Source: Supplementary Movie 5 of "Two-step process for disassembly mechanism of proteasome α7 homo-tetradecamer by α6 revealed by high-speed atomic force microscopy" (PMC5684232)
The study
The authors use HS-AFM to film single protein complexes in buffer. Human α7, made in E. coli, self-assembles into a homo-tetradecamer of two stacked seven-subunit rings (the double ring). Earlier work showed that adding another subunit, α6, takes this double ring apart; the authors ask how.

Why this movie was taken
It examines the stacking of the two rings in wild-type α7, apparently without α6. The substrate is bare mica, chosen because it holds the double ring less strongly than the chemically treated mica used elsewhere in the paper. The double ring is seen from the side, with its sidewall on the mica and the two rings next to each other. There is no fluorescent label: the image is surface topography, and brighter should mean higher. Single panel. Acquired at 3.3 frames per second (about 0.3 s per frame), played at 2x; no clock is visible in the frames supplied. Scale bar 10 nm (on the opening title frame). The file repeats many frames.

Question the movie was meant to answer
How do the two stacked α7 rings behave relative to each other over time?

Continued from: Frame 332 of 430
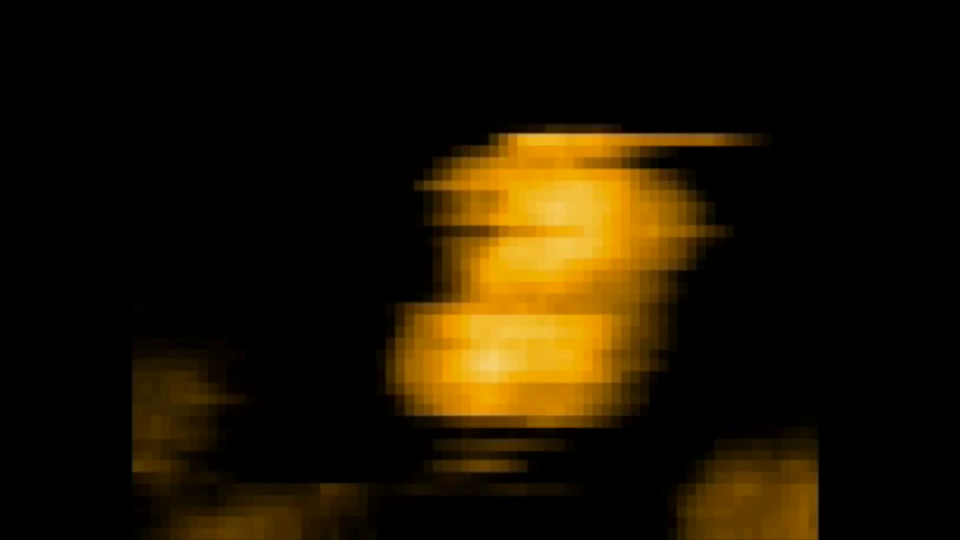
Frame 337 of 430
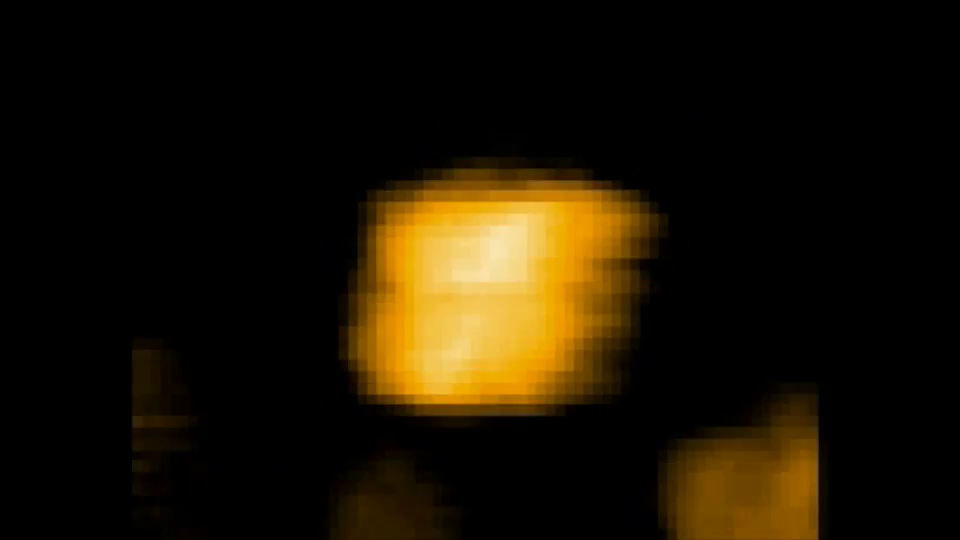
The α7 double ring re-docks within a single scan, about 0.3 s, right after its sideways jump, so the jolt did not break the stack. A nearly continuous high plateau replaces the groove, and the particle shortens by about 3 nm or more, mostly as the upper ring moves in. The upper ring also shifts sideways more than the lower, reducing their offset by about 1.5 nm, so approach and realignment again occur together. Both rings return to within a few tenths of a nanometre of where they lay before the jolt, and the larger neighbour also moves back. The earlier sideways step was therefore a brief excursion, mostly scan distortion or a recoverable tug by the tip, rather than a move to a new site on the mica.

The streaks beyond both ends have gone, which suggests that the earlier gap was partly exaggerated by motion during scanning. Both rings also stand higher, probably because they return to a more upright, mutually supported posture, though rolling could do the same. Low particles nearby rearrange too, consistent with weak adhesion.

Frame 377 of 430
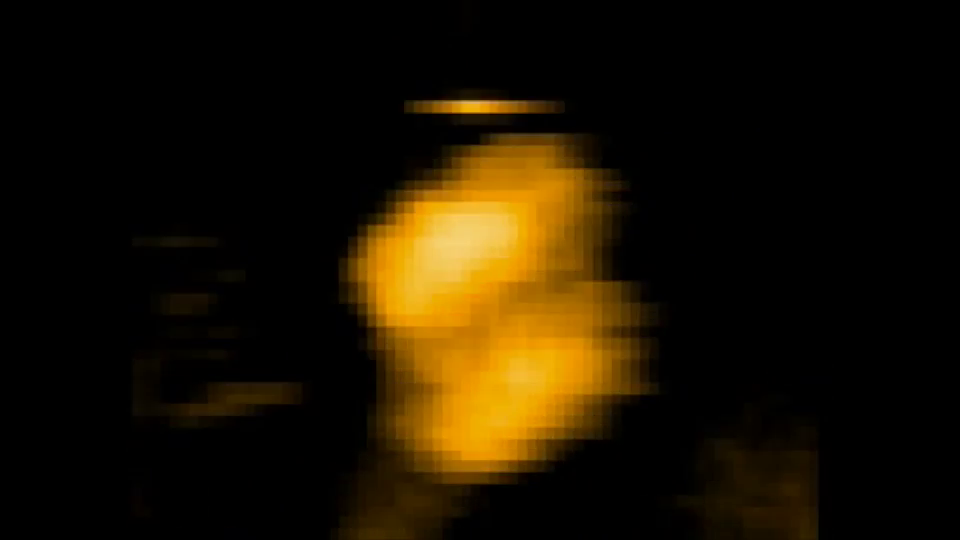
The α7 double ring stays docked for about 1.2 s, slips briefly and recovers, then turns on the mica as a pair with a groove reopened between its rings. The slip comes in one scan, when the lower ring steps sideways and a ragged groove appears with only about 1–1.5 nm of lengthening. Over the next two scans the rings close again, so this looks like a short excursion, perhaps exaggerated by drift and jumps during scanning. A shallow groove then returns, and a low lobe appears beyond the upper ring's outer edge just before the turn.

Within the last scan, about 0.3 s, both rings' long axes swing in the plane by roughly 30° while staying nearly parallel. The reversed sideways offset is therefore mostly rotation of the stack, not new sliding between rings. The remaining contacts probably transmit the turn, although the groove and lower height suggest ring tilt or rolling too. A detached streak just beyond the upper ring probably records the particle jumping under the tip. A low particle now touches the lower ring's outer end and could have been pushed into it. The larger neighbour, which receded by several nanometres about 0.9 s earlier, almost disappears, so weak adhesion, tip pushing and drift all remain possible contributors.

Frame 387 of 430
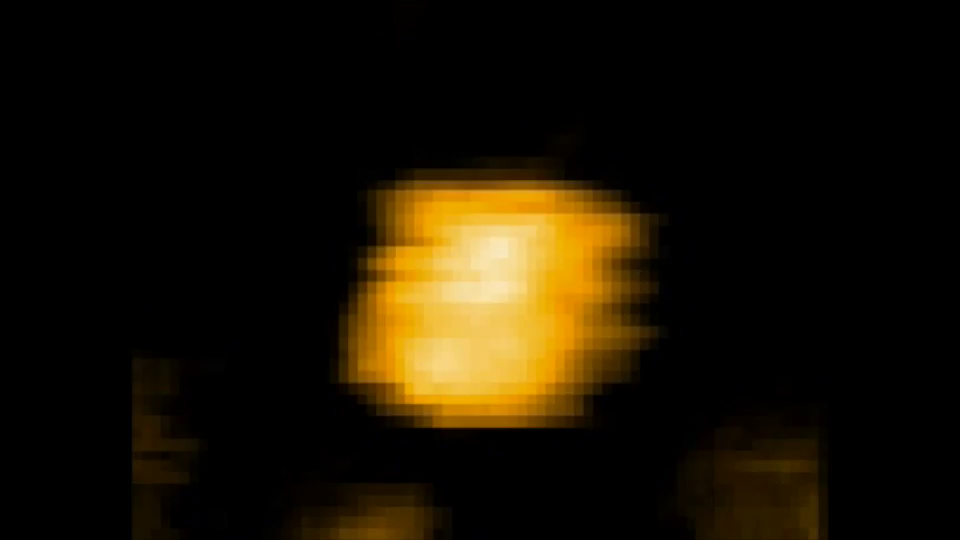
The two α7 rings briefly point in different directions, then re-dock about as fully as in earlier closures, all within two scans (about 0.6 s). In the first scan, the upper ring swings back almost to its pre-turn angle while the lower ring stays rotated. The rings are therefore no longer parallel and a wide groove persists. This could mean in-plane hinging, with the remaining contacts letting one ring pivot against the other. Equally, the whole stack could have turned back once partway through the scan, as the stray line at the interface suggests; if the lower ring's lines were recorded first, that alone would give this picture.

In the second scan, the rings close, mostly because the lower ring's outer edge moves in by about 4 nm, and a high plateau replaces the groove. The low particle on the lower ring's outer side stays within a few nanometres, so field drift cannot explain the closure. Both rings again stand taller, as in earlier docked states. The particle shortens by about 6 nm, but its abrupt outer edge and jagged flanks suggest motion during scanning exaggerated this.

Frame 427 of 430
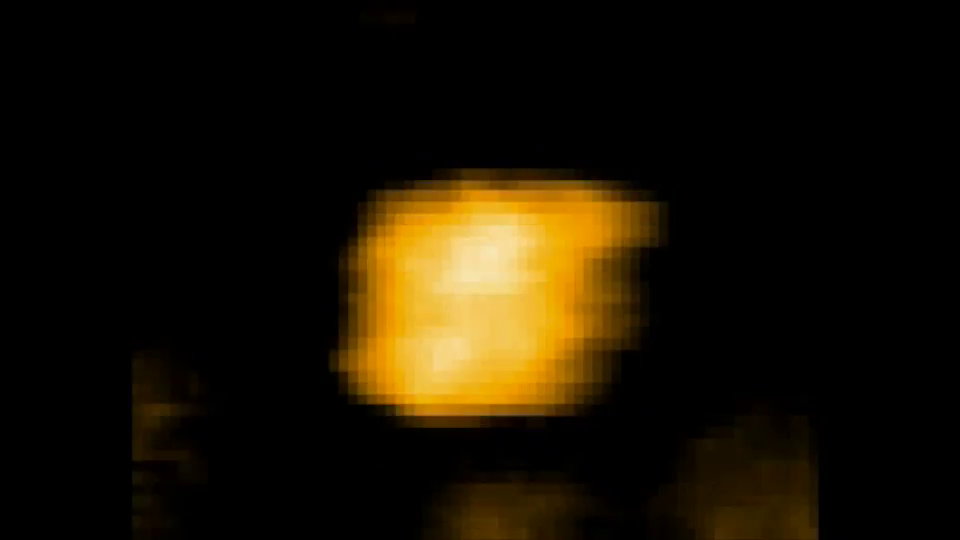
The two α7 rings loosen, turn together, separate while out of line and re-dock within about 2.4 s, again without parting. A groove first forms with no lengthening, so it probably reflects tilt or rolling more than a true gap, and it slowly fills over the next scans. The upper ring's flank then becomes jagged, and in the next scan both rings lie oblique but nearly parallel. One scan later the upper ring has swung back while the lower remains oblique, and their peaks separate to about 11 nm. The following scan brings them back to 6–7 nm under a continuous plateau, with the particle about 3 nm shorter, and the last scan shows the docked state holding.

This repeats the earlier turn, staggered return and docking. The repeat fits in-plane hinging on residual noncovalent contacts, but a whole-stack turn partway through a scan would repeat in the same order, so it does not decide between them. As in the earlier turn, a low particle lies against the lower ring's end as the stack turns; it then moves about 8 nm sideways while the double ring and another neighbour mostly stay put. It may have nudged the ring, or the tip may have swept both. The stack is therefore compliant yet persistent without α6 apparently present.

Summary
Human α7 forms two seven-subunit rings held face to face by noncovalent contacts. In this recording those contacts yield repeatedly but never fail completely. Times are approximate, counted from the first largely fresh scan (near frame 82) at about five movie frames per 0.3 s scan. Earlier frames mostly hold or blend a title scan.

The rings open and partly realign by 0.6 s (frame 92) and stay docked for about 2.1 s. They open in steps to a peak separation near 12 nm at 3.3 s and close to about 6 nm one scan later (frames 137–142). After another 2.1 s docked they open at 5.7–6 s and pass through partial states before re-docking at 7.8 s (frames 177–212). From 8.7 to 15 s a groove is present in all but one of 22 scans, and its width swings every few scans, reaching about 13 nm between peaks (frames 227–332). At 15 s a jolt displaces the field sideways; one scan later the pair is back in place and docked (frames 332–337), and it stays docked for about 1.2 s. From about 17.7 s the stack twice turns and re-docks, ending docked at 20.7 s (frame 427). Thermal motion probably drives this, with tip force contributing.

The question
The two rings wobble: they repeatedly tilt and separate by a few nanometres, then re-dock, often within 0.3 s, without dissociating during about 21 s. The best evidence is axial. From scan to scan the rings move in opposite directions along the stacking axis, largely independently of the larger neighbour, as in frames 137–142. Sideways slips are less secure, because the lower ring's sideways shifts partly follow the neighbour's. Open states are longer, with both rings' peaks lower, as expected if the rings lean apart like a clam shell. Rolling on mica and jumps during scanning leave angles and natural rates uncertain.

Other movies of the paper support a compliant interface. The cross-linked α7-S96C double ring (Movie 8, imaged faster and with α6) shows no comparable groove, whereas here one comes and goes. Movie 6 shows two rings parting completely and rejoining within about 1 s, so the stack can fail even though it does not here. In bulk solution no ring exchange was detected over 14 h (PMC4677347), which suggests that rings that open usually re-dock with the same partner.

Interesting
1. The rings dock while still offset (frame 142). Cryo-EM of α7 in solution, without a mica surface or tip, later found 23% of particles symmetric, 62% with rings offset by 11 Å and 5% open by about 40° while touching at one side (PMC8123668). The states seen here may be exchanges among these. Confidence is moderate for offset docking, low for a one-to-one match, since tip shape and scan drift also produce an apparent offset. Filming a cross-linked double ring on the same bare mica at the same rate would show how much offset and groove scanning alone creates.

2. After two turns, one ring appeared to swing back before the other (near frames 382 and 417). A few residual contacts might act as a pivot, but a single whole-stack turn partway through a scan would look the same. Confidence is low; reversing the scan direction would distinguish them. Opening itself may matter for disassembly: α6 first cracks the ring interface and then occupies the pore (PMC6539845). Movie 7 is titled as α6 binding in the cleft and Movie 8 as its failure to bind cross-linked rings. Whether spontaneous opening sets the rate of α6 entry could be tested by comparing open dwell times with α6 binding rates.

3. The interface switches between long docked periods (up to 2.1 s), a long loosened stretch (8.7–15 s) and docked periods again. The recovery argues against simple progressive damage by the tip. It may instead have strong and weak docked states, or the particle may change its seat on the mica. Confidence is low from one particle, and tapping tips can break even streptavidin–biotin bonds (PMC7496922). Dwell times from many particles at several tip forces and salt concentrations would help.

